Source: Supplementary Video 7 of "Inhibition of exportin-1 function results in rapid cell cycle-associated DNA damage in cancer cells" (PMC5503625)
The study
The authors treat cultured human cells with selinexor, a small molecule that binds exportin-1 (XPO1) and blocks export of its cargo proteins from the nucleus. They use fixed-cell staining and live tracking to study DNA damage, the cell cycle and cell fate, in cancer lines and in non-transformed lines.

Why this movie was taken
It follows a non-transformed line, RPE1 (telomerase-immortalised human retinal pigment epithelial cells), given 1 μM selinexor, for comparison with cancer cells. The cells carry the two FUCCI cell cycle reporters: mKO2-hCdt1(30-120), shown red, and mAG-hGem(1/110), shown green. Red-only nuclei are scored as G1, red plus green (yellow) as G1/S, and green-only as S/G2. The grey image is phase contrast. Single panel, widefield, 20X objective according to the methods. The printed clock runs from 00:00 to 92:40, read as hours:minutes; distinct images are about 20 min apart, judged from the clock and frame count. It is not stated whether 00:00 is the moment of drug addition. No scale bar is given. There is no DNA damage marker and no untreated panel in this movie.

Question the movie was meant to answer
How do the cell cycle state and fate of RPE1 cells behave over time in selinexor?

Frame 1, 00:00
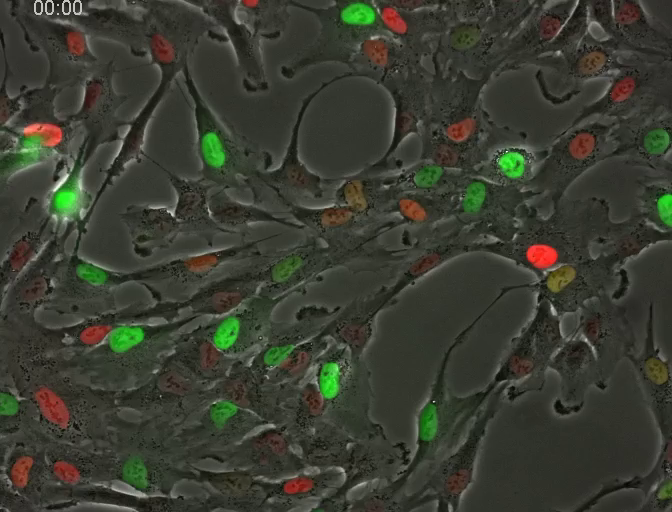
RPE1 cells are immortalised but untransformed epithelial cells, known from other work to keep a working p53 checkpoint. Their two FUCCI reporters read out opposing degradation systems. The Cdt1 fragment builds up in G1 and is destroyed through SCF-Skp2 once S phase begins; the geminin fragment builds up from S phase and is destroyed by APC/C from late mitosis through G1. A dividing cell therefore moves from Cdt1 to brief overlap to geminin, then loses geminin as it divides. Selinexor blocks XPO1, which carries cargoes including p53 and other growth regulators out of the nucleus, so the experiment asks whether these cells keep cycling, stop in a particular phase or die.

At this moment the population is asynchronous. Geminin-only S/G2 nuclei sit among many Cdt1-only G1 nuclei, with a few carrying both near the G1/S boundary. The Cdt1 signal ranges from strong to barely detectable, perhaps because the dim cells are early in G1 or express little reporter. Most cells are flat or spindle-shaped, attached and touching neighbours around open gaps. One geminin-rich cell near the left edge is compact and phase-bright, possibly rounding for mitosis, though no chromosomes are resolved. No widespread death is evident. If drug is already present, no uniform arrest is visible yet.

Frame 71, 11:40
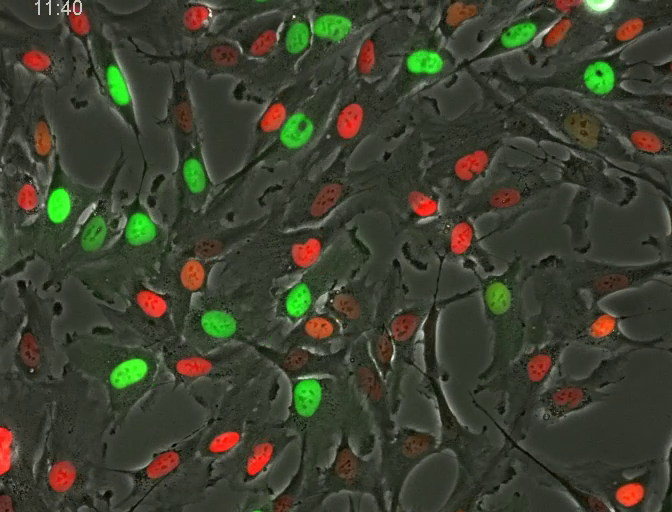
The RPE1 population kept cycling through the first half-day, but toward its end cells are collecting in G1. Mitosis runs to completion: between about 05:30 and 09:20 at least six rounded, geminin-rich cells become phase-bright pairs, including at 06:30, 06:50, 07:40, 07:50 and two at 09:20. Geminin drops as they split, as expected when APC/C switches on in anaphase. Geminin-only nuclei rise from about 19 to about 30 by 04:00, so cells were also still entering S phase. By 11:40 they have fallen back to about 16, Cdt1-only nuclei outnumber them by nearly three to one, and many carry stronger Cdt1 than the dim G1 nuclei at the start. Double-positive nuclei, already few, are down to about three.

Daughters that finish division and then linger in G1 would produce this pattern, because Cdt1 reporter accumulates until S-phase entry. XPO1 inhibition probably favours this by retaining p53 and other growth inhibitors in the nucleus, but neither is measured here. The field shifts, so individual lineages are hard to follow and sampling may contribute. Most cells remain spread and attached, without widespread death.

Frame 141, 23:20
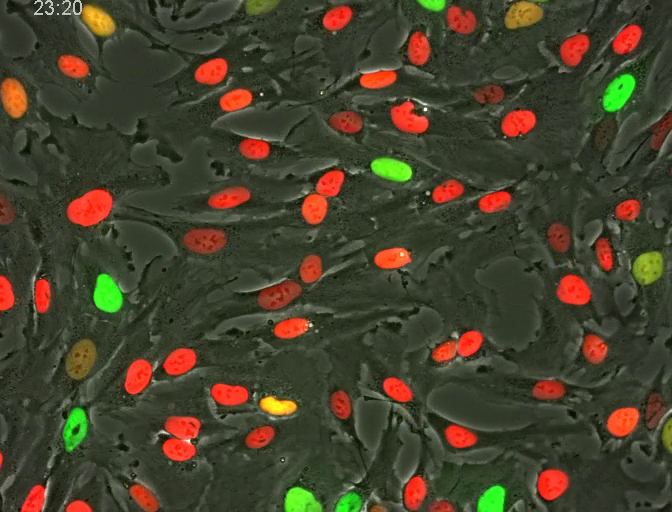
The RPE1 population is now mostly Cdt1-positive, and cells appear to reach this state by two routes. Some still divide: round geminin-positive cells become phase-bright pairs at 13:40, 17:40 and 19:50, losing geminin as they split. Other cells seem to skip mitosis. At least two geminin-positive nuclei on the left gradually gain Cdt1 and lose geminin between about 15:30 and 23:20, the signals crossing near 20:20–21:20, each staying flat and single. Geminin-only nuclei have roughly halved.

That order is the reverse of S-phase entry. It suggests premature APC/C-Cdh1 activity in G2, which p53 and p21 drive in DNA-damaged RPE cells (PMC5418196); neither is measured here. Such cells would be G1-like with replicated DNA, so the earlier explanation of G1 build-up by division alone looks incomplete, and not every double-positive nucleus is at G1/S. Cdt1-positive nuclei are also about a third larger than in the first hours, so cells probably keep growing while division fails. A bright elongated nucleus low in the field instead gains geminin by 23:20, consistent with S-phase entry. Field drift leaves lineages provisional. Most cells remain attached, without widespread death.

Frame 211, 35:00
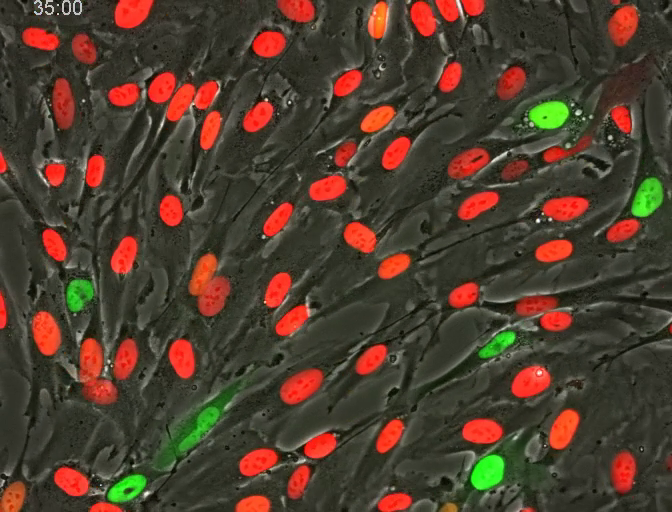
The RPE1 population is settling into a G1-like state, and leaving the cycle without mitosis is now clearer. The geminin-only nucleus left of centre at 23:20 stays single and flat as it passes through double-positive at about 27–29 h to almost pure Cdt1 by about 30 h; the one at upper centre turns sooner. Geminin destruction with Cdt1 return fits APC/C-Cdh1 activation in G2, leaving unseparated replicated DNA. In DNA-damaged RPE cells this exit needs p21 and nuclear trapping of cyclin B1 (PMC5418196); blocked export might favour the same trapping here, but that is a guess. I see no convincing mitotic rounding.

Cdt1-positive nuclei are now about 1.6 times their starting area: cells keep growing, or flatten, without dividing.

The elongated double-positive nucleus goes the other way, losing Cdt1 over about eight hours while keeping geminin, which fits S-phase entry. From about 27:50 it is lobed and some geminin reporter appears in its cytoplasm, perhaps from a leaky envelope, so leakage could add to the Cdt1 loss.

About seven geminin-only cells remain; several have held geminin throughout, suggesting prolonged S/G2. One beside the upper-right gap gathers phase-bright vesicles, possibly stress. Most cells are aligned and attached, so crowding could also hold some in G1.

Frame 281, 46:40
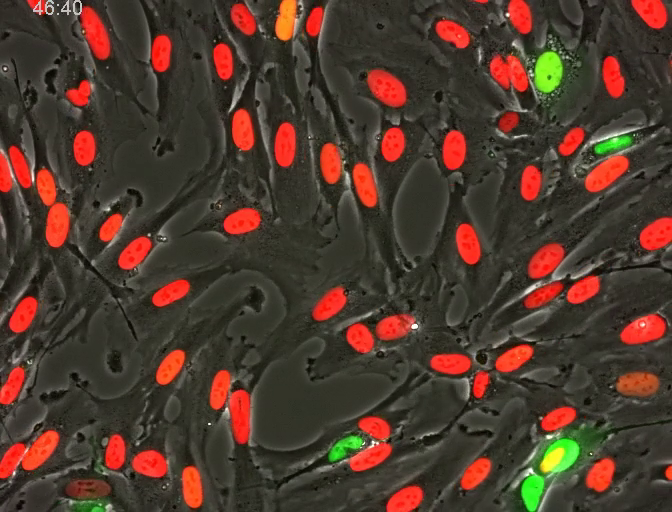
The RPE1 arrest is deepening, and crowding now looks a poor explanation for it: cell-free gaps widen across the monolayer, yet the Cdt1-positive cells beside them do not switch to geminin. An internal block, plausibly p53-p21, fits better.

The few S/G2 cells diverge. Two flat, single nuclei on the right go from double-positive at about 37–39 h to mostly Cdt1 over several hours, again consistent with G2 exit without division. The vesicle-rich cell keeps strong geminin throughout, but its nucleus also carries weak Cdt1 reporter that climbs slowly over the interval, so its S/G2 stall is not complete: SCF-Skp2 is perhaps failing while APC/C stays off. Two other cells keep geminin without visible Cdt1. One of them is now narrow and phase-bright, but no chromosomes or division are visible. The yellow area at lower right may be two overlapping nuclei.

The gaps probably reflect cell retraction and modest loss, though field drift contributes. Around 42:50 a few Cdt1-positive cells round up or have shrunken nuclei; lacking geminin, they are more likely stressed, dying or briefly detached than mitotic. Most cells remain attached.

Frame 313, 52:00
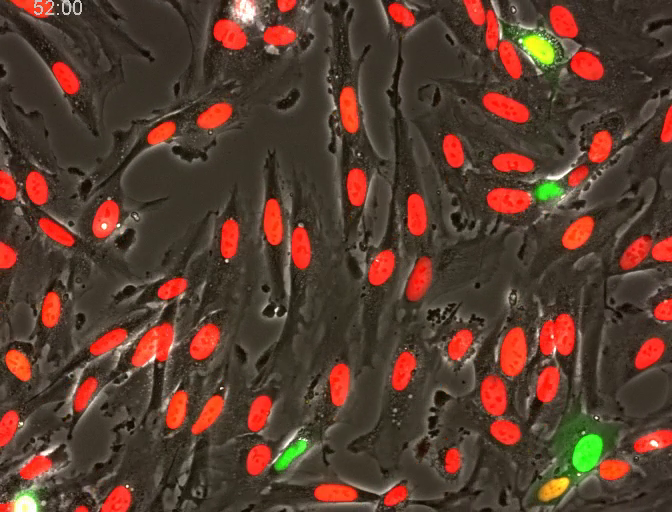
The arrest now reaches a long-stalled RPE1 cell: the vesicle-rich S/G2 cell's slow Cdt1 gain speeds up from about 48 h and makes it clearly double-positive by 52:00, its nucleus still single. Geminin falls only slightly at first, so Cdt1 is stabilised before geminin is destroyed. That order suggests falling CDK2 and SCF-Skp2 activity ahead of full APC/C-Cdh1 activation, a slow and still partial G2 exit without division. Its body also narrows and turns phase-bright at the margin, suggesting retraction under stress.

Other geminin-positive cells have not made that switch. The lower-centre cell stays narrow, and the one at right contracts to a small, compact nucleus without dividing. At lower left, a geminin-positive cell becomes phase-bright within the last hour; mitotic rounding and death both remain possible. At lower right, the apparent yellow patch separates into a geminin-only nucleus and a distinct double-positive-looking neighbour, supporting overlap.

Cdt1-positive cells keep moving and elongating around widening gaps, with no clear S-phase entry, so they are arrested but still motile. Most remain attached.

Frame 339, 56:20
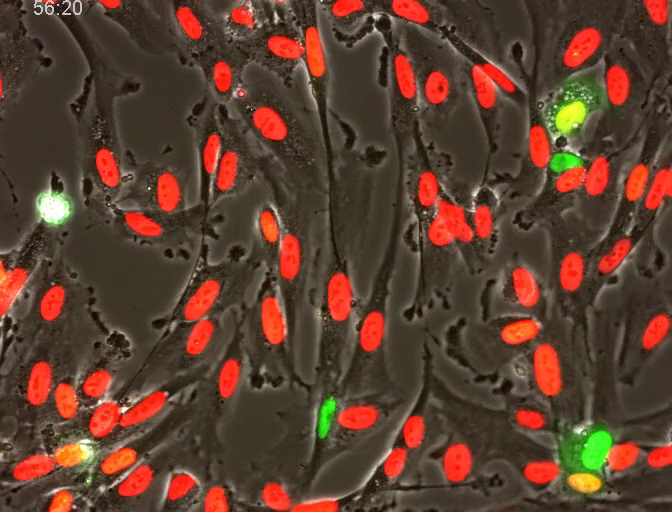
The RPE1 arrest holds among the G1-like cells, while the remaining geminin-positive cells show more stress and still no clear division. The lower-left cell stays round and phase-bright for over three hours, then collapses abruptly between 55:20 and 55:30. Its geminin reporter spreads into a granular patch that fades by 56:20. No daughter pair or re-formed nucleus appears, and the Cdt1-positive nucleus beside the patch was already a separate neighbour before the collapse. Death with rupture and reporter leakage therefore fits much better than mitotic slippage, though the long rounding could have been a failed mitosis.

The vesicle-rich cell contracts and accumulates more vesicles, yet stays double-positive, so its G2 exit is stalled or very slow. The lower-right geminin-positive cell also contracts and becomes granular. The compact right-hand and narrow lower-centre cells keep geminin without dividing. A round geminin-positive cell appears at left between 56:10 and 56:20, where no geminin-positive cell stood before; it must have drifted in detached, so it does not mark mitotic entry.

Cdt1-positive cells still migrate, stretching or crowding together without evident S-phase entry: they remain alive and motile.

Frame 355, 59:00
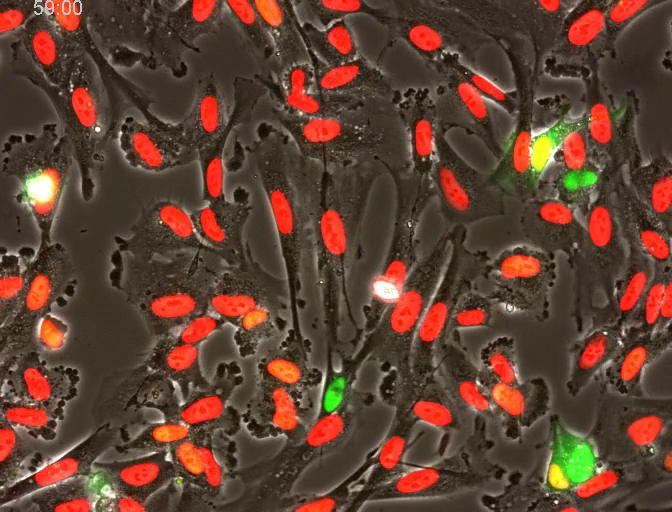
The RPE1 arrest persists: Cdt1-positive nuclei dominate and none visibly becomes geminin-only, although their cells keep spreading, retracting and changing neighbours within hours. The block therefore spares the motility machinery.

The stressed geminin-positive cells diverge. The vesicle-rich cell loses many of its vesicles and spreads again into a long, thin shape, so its contraction was at least partly reversible; its nucleus stays double-positive. The lower-right cell tapers while geminin reporter brightens in its cytoplasm, yet its nucleus is still the brighter part. Thicker, contracted cytoplasm or some leakage could explain this, and the saturated nuclear signal prevents a true ratio. The compact right-hand nucleus looks two-lobed by 59:00, but both lobes keep geminin, so nuclear deformation is likelier than division. The lower-centre cell holds geminin too.

At lower left, a vesiculated geminin remnant lies apart from the Cdt1-positive nuclei, as a dead cell would. The round left-hand cell now rides on a Cdt1-positive cell that keeps spreading. A phase-bright body lands over a Cdt1-positive nucleus near the centre by 57:30 and persists without dividing; the nucleus beneath stays intact, so the body is probably a detached dying cell.

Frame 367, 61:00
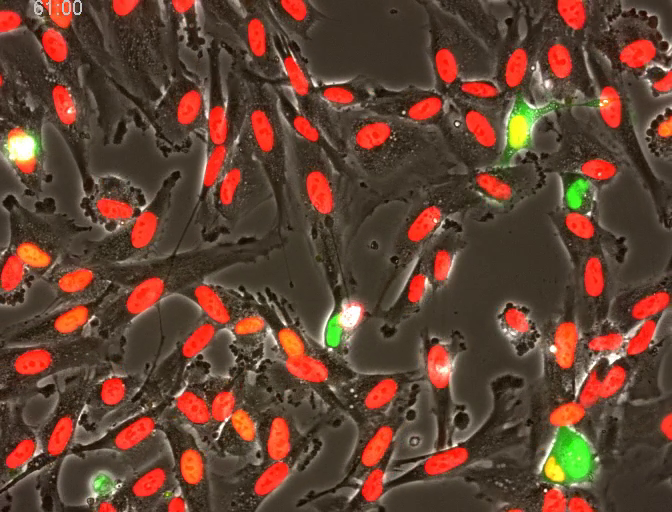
The RPE1 arrest holds, and the arrested cells still repolarise within an hour. One Cdt1-rich cell with slight geminin spreads a broad lamella into the central-right gap until about 59:40, then elongates and joins neighbours below by 60:40. A smaller Cdt1-positive cell pulls free of its neighbour by 60:20 and contracts, isolated, by 61:00. This movement enlarges the gap without any visible death there, so gaps are a poor measure of cell loss.

The vesicle-rich cell's respreading was brief: it pulls back by 60:40–61:00 around a still double-positive nucleus, leaving a thin process toward a neighbour. Geminin reporter remains in its cytoplasm. The compact right-hand nucleus changes from two-lobed to compact and irregular without separating, which strengthens nuclear deformation over division. The lower-right cell retracts its taper but keeps geminin.

The phase-bright body shifts onto the lower-centre geminin-positive cell, probably a dying cell carried by its neighbours; engulfment is not shown.

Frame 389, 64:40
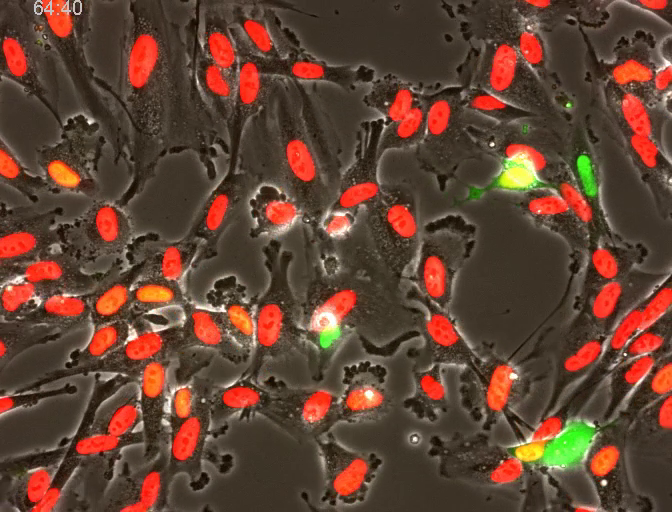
The G1-like block holds. Several Cdt1-rich nuclei left of centre carry weak geminin reporter throughout yet never lose Cdt1, so intermediate colour here need not mean imminent S phase. Slow or incomplete geminin clearance by APC/C-Cdh1 is possible, but so is a stalled G1/S transition.

The arrested cells still remodel adhesion. One Cdt1-positive cell below the centre is round and phase-bright at 63:30, and a single spread cell with an oval nucleus occupies its place by 64:00. Rounding among arrested cells, including those around 42:50, therefore need not mean death.

The compact right-hand geminin-positive nucleus stretches out by 62:50 and is one smooth rod by 64:00, settling its lobes as reversible deformation rather than division. The double-positive cell withdraws its beaded process and extends another on the opposite side. The lower-right cell spreads again with a nucleus still distinct at 62:40; by 64:40 strong geminin reporter extends through the cell body. A failing nuclear barrier is possible, but the signal saturates, so equal nuclear and cytoplasmic levels are not shown. The lower-centre cell loses its long process and contracts beneath the phase-bright body, keeping geminin.

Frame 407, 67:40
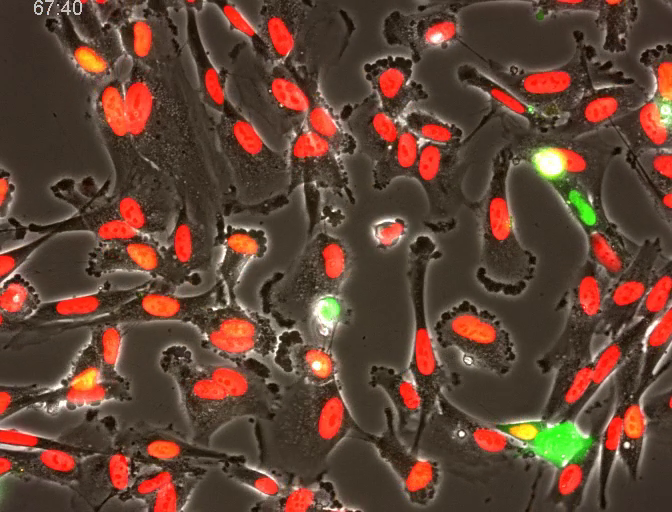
The G1-like arrest holds, while two of the last geminin-positive cells round up. The vesicle-rich double-positive cell withdraws its process by about 65:40 and stays compact and intensely phase-bright from 66:10. Retained Cdt1 reporter and the lack of any daughter pair argue against ordinary mitosis, though it has recovered from contraction before. The lower-centre cell loses its phase-bright companion by 66:00, lengthens and turns phase-bright at 66:10–67:10, then contracts within half an hour into a vesiculated ball. It still concentrates geminin, so it may be dying in S/G2 or only losing adhesion for a time. The right-hand cell keeps its geminin as its rod shortens and buckles; the lower-right cell's reporter still fills its body.

Arrested Cdt1-positive cells increasingly migrate singly, with ruffled lamellae. Left of centre they collide, packing separate nuclei into pairs by 66:40–67:40, so paired nuclei here are not evidence of division. One small Cdt1-positive cell rounds up alone in the gap; detachment or temporary loss of adhesion are both possible.

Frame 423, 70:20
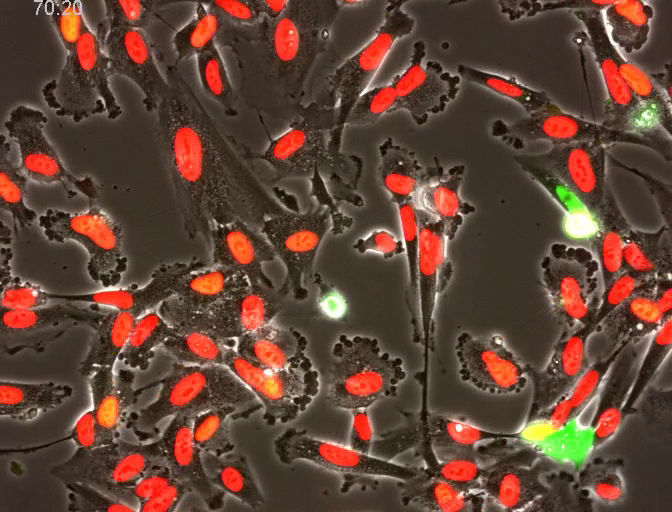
The RPE1 G1-like arrest holds: Cdt1-positive cells still migrate and change neighbours, and none clearly becomes geminin-only. The packed pairs left of centre come apart by 68:10–69:30, their nuclei moving off in separately spread cells. This confirms brief collisions rather than recent divisions or binucleation.

Adhesion loss is also temporary here. The small cell alone in the gap stays round until about 69:50, then puts out ruffles by 70:20. A second Cdt1-positive cell, at the top of the elongated cluster, rounds and blebs around 69:30 but has spread again by 70:20, with no daughters evident. Contractility and attachment are probably fluctuating in living cells.

The geminin-positive cells remain contracted. The lower-centre ball becomes smooth, loses its neighbour as that cell moves away, and is round and phase-bright by 70:10–70:20. It keeps concentrated geminin and shows no rupture, so reversible rounding and death both remain possible. The vesicle-rich cell stays compact without recovering, so death is increasingly likely. The right-hand cell, now beside it, extends a tapered process containing faint geminin, while the lower-right cell's reporter still fills its body.

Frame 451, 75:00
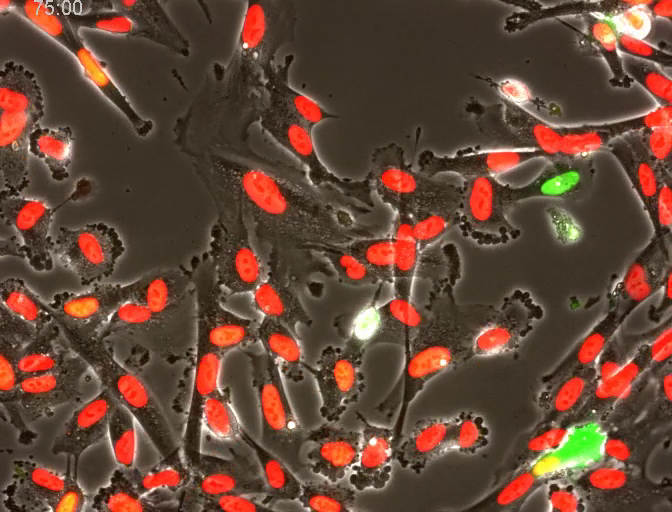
The G1-like arrest holds: Cdt1-positive RPE1 cells still migrate and none clearly becomes geminin-only. The small cell that had rounded up alone rejoins a neighbour by 72:40–73:30 with a small, lobed nucleus, so its loss of adhesion was reversible.

The last geminin-positive cells diverge. The vesicle-rich cell abruptly loses its phase-bright body between about 70:30 and 70:50, leaving a dim, granular remnant that a passing Cdt1-positive cell leaves behind by 73:30; this strongly favours death after stalled G2 exit, probably with membrane rupture. The right-hand cell recovers, its tapered nucleus becoming a smooth oval in a spreading cell that still lacks Cdt1, so prolonged S/G2 arrest is survivable. The lower-centre cell stays rounded but keeps concentrated geminin and later shows thin attachments and an oval shape, so it is probably alive. The lower-right cell's reporter still fills its body.

At upper right, a spindle-shaped Cdt1-positive cell contracts by 73:30 and stays phase-bright; death or temporary rounding remain possible.

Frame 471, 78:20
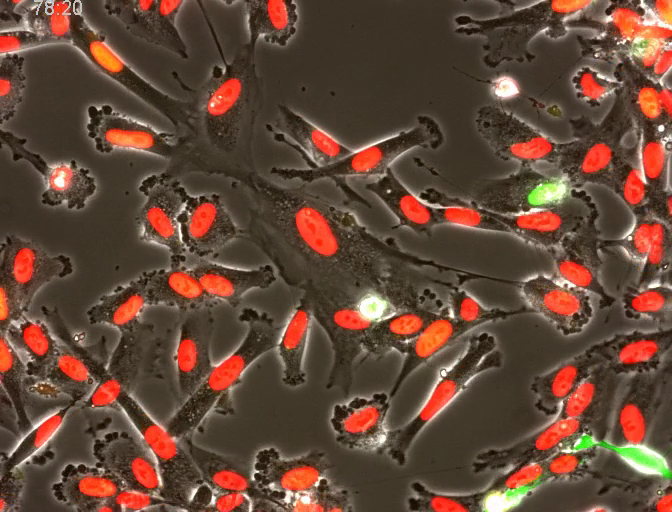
The G1-like RPE1 arrest holds, with no Cdt1-positive cell clearly becoming geminin-only. The broad central cell stays flat around one large, Cdt1-rich nucleus while smaller neighbours migrate past. That looks senescence-like and could reflect unseparated replicated DNA, but neither senescence nor DNA content is measured.

The lower-centre geminin-positive cell fluctuates: it loses part of its phase-bright rim around 76:10–76:40, then rounds again by 77:10 and remains compact. It is not yet a proven corpse, but it neither recovers nor divides. The right-hand cell keeps nuclear geminin without Cdt1 as it changes from oval to rod and back, and by 78:20 it overlaps the vesicle-rich cell's granular remnant; uptake is not shown.

The lower-right cell draws into a thin strand, yet its body-wide reporter persists, so any nuclear leak has not meant immediate rupture. Its double-positive neighbour becomes phase-bright by 77:50, with mitosis or stress unresolved. At upper right, the contracted Cdt1-positive cell shrinks further without respreading, making death more likely.

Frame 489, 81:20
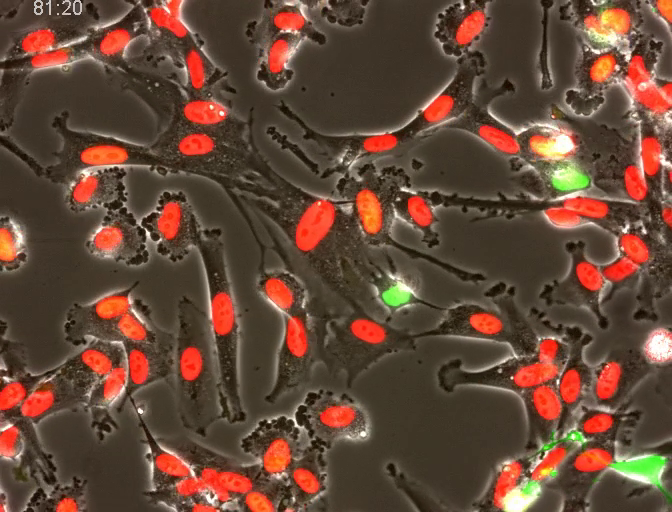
The long-stalled geminin-positive cell at lower centre is alive. It sheds its phase-bright rim between about 79:50 and 80:20, and by 80:50–81:20 it has a compact, geminin-rich nucleus and thin processes reaching out to the substrate or neighbours. The cell regains attachment after hours of rounding, without dividing or visibly gaining Cdt1. The right-hand cell likewise keeps nuclear geminin, so some S/G2 arrest is durable.

The G1-like arrest also holds. One Cdt1-positive cell rounds at 78:50 and respreads by 79:50, while the broad central cell keeps its single large nucleus.

At upper right, a migrating cell with a Cdt1-rich nucleus meets the shrunken phase-bright body by about 79:50, and the two then move together. This suggests adhesion to a dying cell or its engulfment; RPE cells are phagocytic, but internalisation is not shown. The lower-right cell broadens again with body-wide geminin reporter, its far process now thin and beaded. Its phase-bright neighbour yields no clear daughters.

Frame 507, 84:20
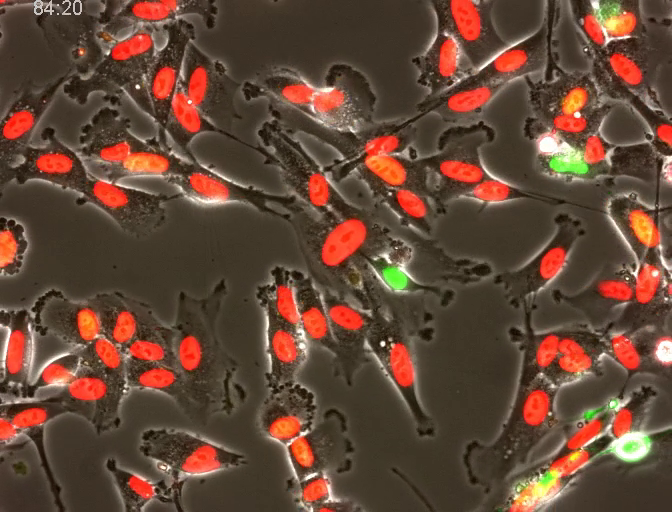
The G1-like RPE1 arrest holds: no Cdt1-positive cell clearly becomes geminin-only, yet these cells still migrate and remodel adhesion. One, right of the long-lived lower-centre geminin cell, rounds up by 82:50 and is a spread spindle by 83:50. At top centre, a compact Cdt1-positive cell meets a spread neighbour by 83:50, so their close nuclei reflect contact, not division.

At upper right, the migrating cell leaves the phase-bright body behind by 81:50–82:20, so the body had adhered rather than been engulfed. The body, trailing a thin tether, then lodges against the right-hand geminin-positive cell. That cell keeps a geminin-rich, elongated nucleus without Cdt1, and the lower-centre cell stays attached with geminin, supporting durable S/G2 arrest.

The lower-right cell draws in its broad body by 82:50 and is round and phase-bright by 84:20. Stress, loss of adhesion, early death and mitosis all remain possible, since neither chromosomes nor rupture are visible. Its double-positive neighbour, rounded since late in the previous day's arrest, is granular and vesiculated by 84:20 without having divided, so it is probably dying.

